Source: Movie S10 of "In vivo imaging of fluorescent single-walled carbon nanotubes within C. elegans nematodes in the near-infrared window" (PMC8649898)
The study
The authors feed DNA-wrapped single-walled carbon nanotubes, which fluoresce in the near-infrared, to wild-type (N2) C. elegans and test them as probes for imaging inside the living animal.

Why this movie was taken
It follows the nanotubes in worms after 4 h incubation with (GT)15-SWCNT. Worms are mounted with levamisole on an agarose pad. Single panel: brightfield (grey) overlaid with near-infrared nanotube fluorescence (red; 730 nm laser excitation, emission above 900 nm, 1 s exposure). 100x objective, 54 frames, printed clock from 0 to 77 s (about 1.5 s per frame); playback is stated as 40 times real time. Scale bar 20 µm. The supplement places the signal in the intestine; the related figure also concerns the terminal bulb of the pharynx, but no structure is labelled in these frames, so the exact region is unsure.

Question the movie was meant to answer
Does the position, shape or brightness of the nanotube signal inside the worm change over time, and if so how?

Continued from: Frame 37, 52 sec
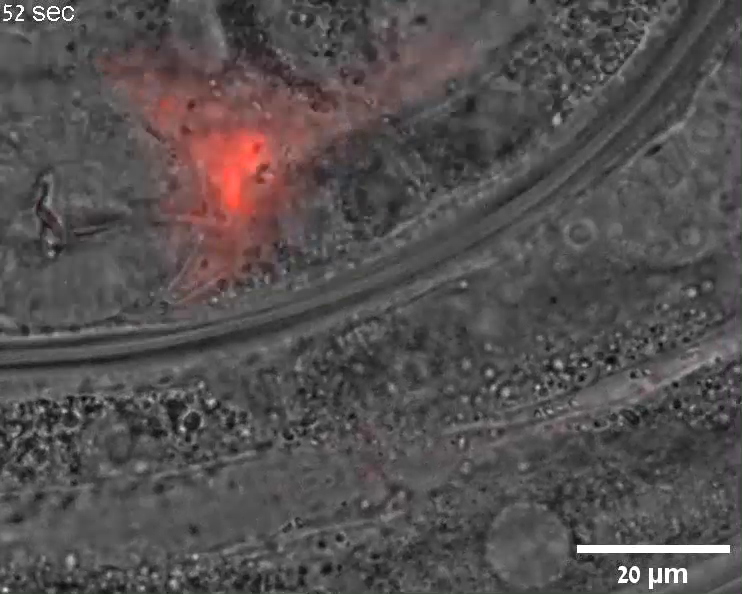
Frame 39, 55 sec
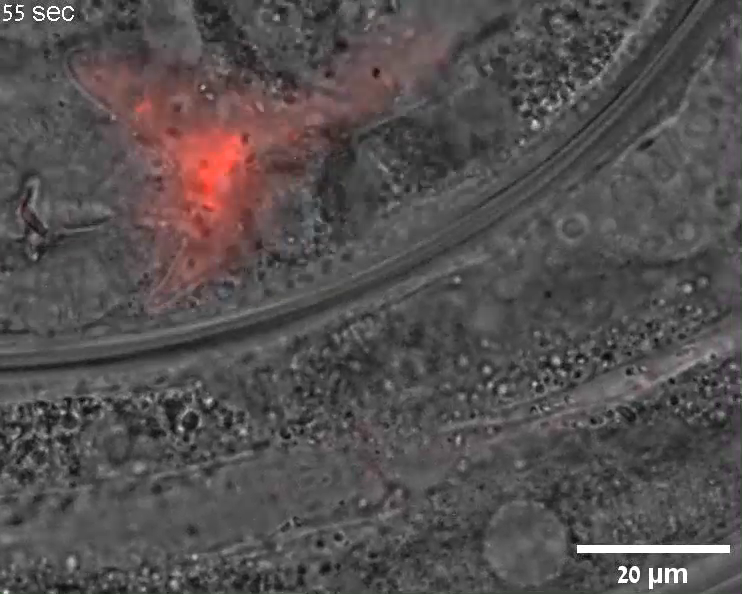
The pharynx backs off the funnel and the packed contents loosen, reversing the 52 s squeeze. By 53 s the grinder and nearby rods are still about 1 µm farther tailward. By 55 s they have slid nearly 3 µm headward, while the folded-back stretch's large nucleus stays almost still. The nanotube patch softens at its edges, and signal strengthens in the lower funnel and the neck leading into the gut lumen, where wall and rods sharpen. Probably the retreating bulb gives the pool room, although this tissue also came into better focus.

The nanotube patch and compact spot shift headward together by nearly 2 µm at 53 s, before the bulb and rods reverse, and keep almost the same separation. That is best explained by fluorescence and brightfield capturing different moments of one movement, so the mismatched bulb, rod and patch displacements in earlier notes, including 52 s, are unreliable evidence of slippage. The shared spot and patch motion is internally consistent and still favours reversible deformation over transit.

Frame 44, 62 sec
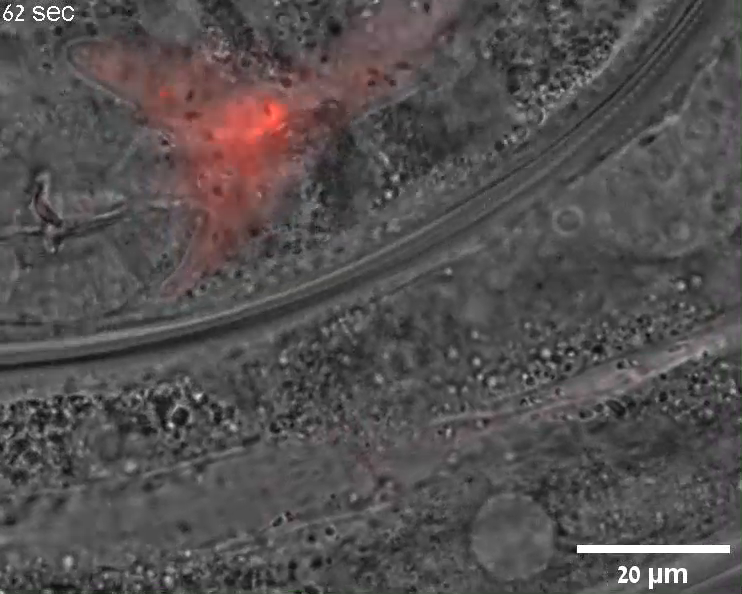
The nanotube pool redistributes within the funnel, towards the gut neck, before the pharynx makes another tailward thrust. Between 55 and 57 s the brightest part shifts about 4 µm towards the neck, while the grinder and compact spot move 1 µm or less. The steady spot means a timing mismatch cannot explain this; a pulse of local flow probably can, perhaps as the lumen opened, though refocusing remains possible.

The patch then holds until 59 s. By 61 s it broadens towards the neck and shifts about 2 µm with the spot, before the bulb and rods follow at 62 s. That lag again supports fluorescence and brightfield capturing different moments. The folded-back stretch's nucleus moves about 2 µm the other way overall, excluding uniform drift.

The patch now lies across the gut entrance and its former tail near the valve has dimmed, unlike the tightly packed pool at 52 s. This could be the start of transit, but no clump has travelled down the gut, and earlier excursions reversed.

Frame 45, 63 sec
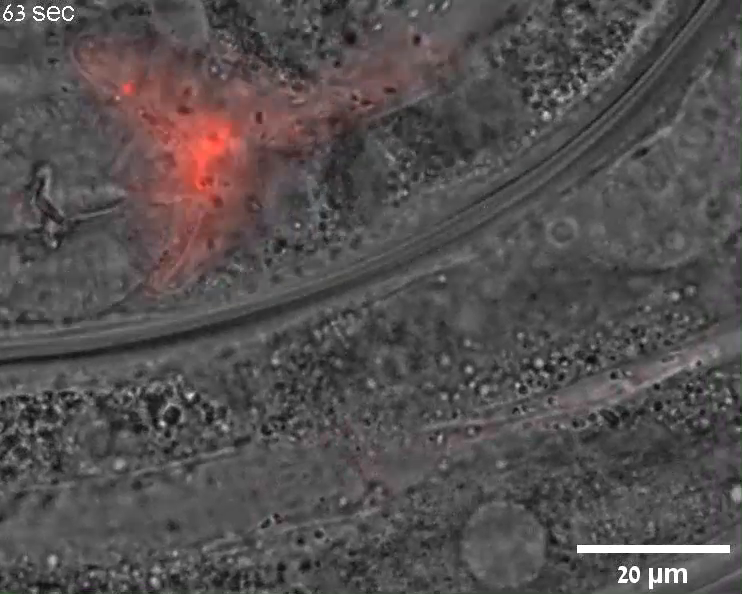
The nanotube pool recoils towards the pharynx, undoing the shift towards the gut neck, so the possible start of transit I raised at 62 s now looks like another excursion. The compact spot moves about 5 µm headward, while the patch moves 7–8 µm and regains an upright tail near the valve channel. Measured against the spot, the patch returns by about 4 µm, roughly what it gained by 57 s. This probably reflects the lumen closing behind it or an elastic rebound of the funnel wall, although the gut neck has also changed focus.

The grinder stays put and the rod pair beside the spot moves less than 1 µm, so most of the shared fluorescence movement again looks like a different moment of tissue motion than brightfield captured. That mismatch also explains faint signal overlying the bulb's rear, which should not be read as nanotubes entering pharyngeal tissue. The folded-back stretch's nucleus shifts about 1.5 µm, too little for drift to explain the recoil.

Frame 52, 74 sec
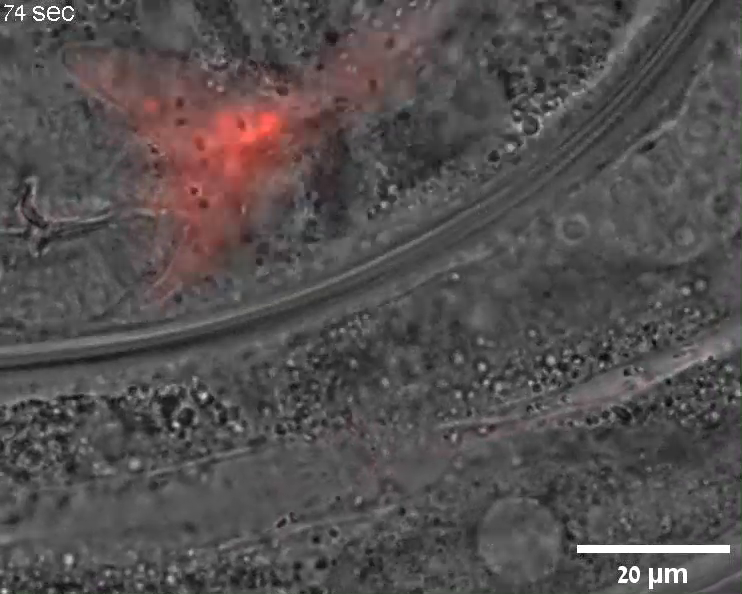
The pharynx and anterior gut run another squeeze-and-release cycle, ending with the contents leaning towards the gut neck. By 66 s the grinder retreats about 4 µm headward while the folded-back stretch's nucleus moves 2–3 µm the other way. The pool then holds nearly still until 71 s, with the patch broad and wedge-shaped. At 72 s the bulb thrusts back tailward by about 2 µm, the gut wall behind it by about 3 µm, and the nanotubes pack into a brighter, upright clump; by 74 s the bulb has eased about 1 µm headward and the clump gives way to an oblique streak pointing into the neck.

In that last step the patch shifts about 6 µm but the compact spot only about 1 µm, so a mistimed fluorescence exposure cannot account for it. Probably the released funnel and opening lumen let fluid move tailward, though refocusing may reveal a different part of the pool. The dimmer valve end fits redistribution, as at 62 s, and that excursion reversed. The band farther down the gut brightens only slightly, so lasting transit remains unsupported.

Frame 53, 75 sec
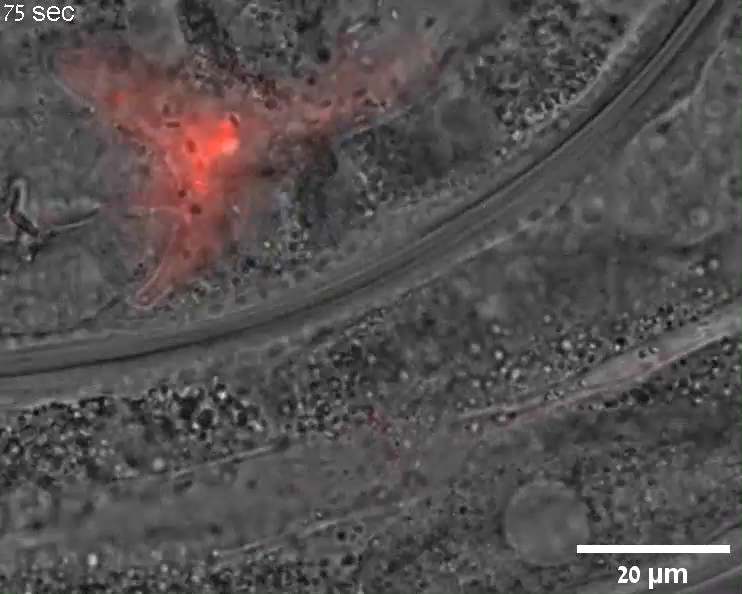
The pharynx keeps backing off, and the nanotube pool recoils from the gut neck, so the tailward lean at 74 s proves temporary, as at 63 s. The grinder and the rod pair in the funnel move about 1.5 µm headward, while the compact spot moves about 4 µm and the patch nearly 6 µm. The rods keep almost the same spacing, so the larger fluorescence movement shared by spot and patch again probably reflects a different moment of tissue motion than brightfield captured.

Measured against the spot, the patch still shifts about 3 µm, mostly towards the valve, and its oblique streak regains an upright tail. Probably the neck closes or the funnel wall rebounds, returning fluid to the valve end. The folded lumen beside the bulb's lower corner also sharpens, so refocusing may contribute. The folded-back stretch's nucleus moves about 4 µm the other way, excluding uniform drift. The band farther down the gut dims again, giving no sign of net transit.

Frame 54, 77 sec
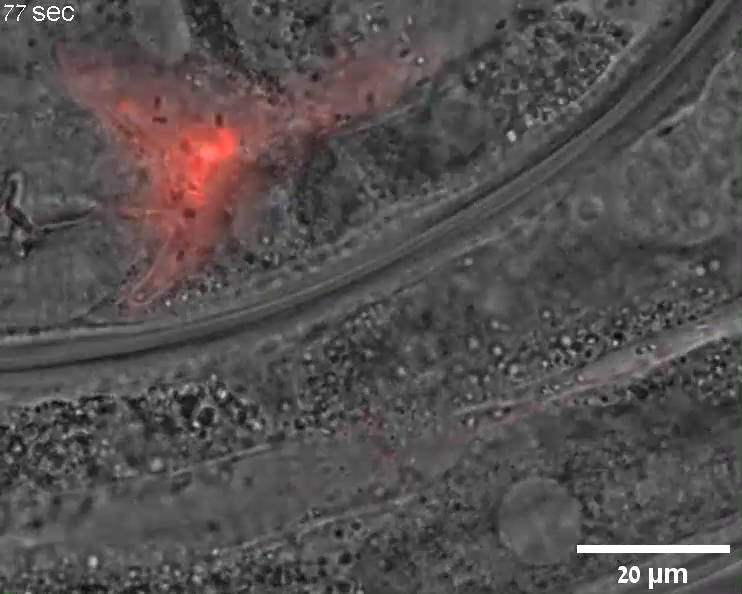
The anterior gut is settling, and the movie ends with the nanotubes still pooled against the pharynx. The grinder and funnel rods move only about 1–1.5 µm, mostly headward, while the compact spot and the patch's outer lobe shift about 1 µm together the opposite way. That shared shift partly reverses their overshoot at 75 s, supporting a timing mismatch between fluorescence and brightfield. The patch keeps its tail towards the valve, although its brightest point shifts within it. A rod at its outer edge now sits clear of it, probably through the same mismatch or a change of depth.

Over 77 s, the signal changes position, shape and local brightness repeatedly. Each tailward lean reverses, but the pool ends more tightly packed behind the bulb, and dimmer farther back, than the long band at the start. This fits loose luminal contents squeezed and released by residual pharyngeal and gut movement despite levamisole, with refocusing contributing. No clump clearly travels down the gut, and the folded-back stretch of gut stays dim. The movie cannot exclude some nanotubes being bound to or taken up by intestinal cells, and it is too short to measure clearance.

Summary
The pharynx normally passes ground food through a valve into the intestine, whose lumen stores and moves it tailward. No structure is labelled, but the grinder-like folds, valve channel and granule-filled cells place the main nanotube pool at the anterior intestinal lumen. Although the worm is paralysed with levamisole, its pharynx or bulb region repeatedly shifts 2–4 µm, and the funnel behind it deforms. The pool appears pinched at 1 and 11 s and rejoined at 2 and 13 s. It packs against the bulb at 17–19, 39, 52 and 72 s, and leans towards the gut neck at 27–33, 62 and 74 s before recoiling. Recovery of the rod spacing by 44 s suggests viscous contents squeezed and released, though focus and timing mismatches between channels limit this.

In feeding worms the defecation cycle drives gut contents forward to the pharynx and then back, about every 45 s (PMC9492717). The forward surge between 15 and 17 s resembles its first step, but the tail is not identified in view and the shifts every few seconds are too frequent for that cycle alone. Levamisole inhibits pharyngeal pumping (PMC6287544), and frames 1.5 s apart could not resolve single pumps, so the driving muscle remains unknown.

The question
The movie answers this partly. Position and shape change clearly, mainly in one abrupt step rather than a steady trend. Measured from a compact spot at the bulb margin, if it is the same spot throughout, the centre of the brightest patch goes from about 25 µm away at 13 s to 12 µm at 17 s. It spreads back to about 17 µm at 31 s, and lies about 13 µm away at 55, 62 and 77 s. Signal near the bulb rises by about half between 15 and 17 s and falls by nearly half in the gut behind; by 31–33 s both are close to their starting levels, then the pool packs again. Total signal also ends about 15–30% above the start. Refocusing, contents entering from outside the view and a clipped display in the brightest patch prevent reading this as a change in nanotube amount or emission. No lasting tailward transit is evident here, and uptake cannot be judged. In the companion low-magnification movie (S9), the pool travels about 45 µm down the gut by 46–50 s and returns by about 62 s, so larger reversible shuttling does occur.

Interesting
First, the second body stretch often moves opposite to the pharynx. It is probably the same worm's hind body: the companion movie shows a matching layout in a single worm folded head to tail, and its two stretches also tend to move oppositely. Tissue sliding along one folded body would appear reversed in this way. I am fairly sure of the motion and the fold, less so of the cause; a straight worm filmed along its whole length would test it. If this is right, the faint signal there means few nanotubes have reached the hind gut, not that a neighbour ate less.

Second, intact rods about 2 µm long sit in both gut stretches. They are probably bacteria that survived the grinder, as a few do in young adults (PMC10384281), and might carry or trap nanotubes. Confidence is moderate; feeding GFP-labelled bacteria with nanotubes, and nanotubes without bacteria, would test this.

Third, a spot about 1 µm across is seen near the bulb margin from 2 s on, with short gaps, while the larger patch changes shape. It may be an aggregate, perhaps stuck to the lining, but attachment is uncertain because nearby rods sometimes move with it. Simultaneous two-channel z-stacks, emission spectra and a nanotube-free chase with a lumen-membrane marker could separate aggregated, bound and loose nanotubes.

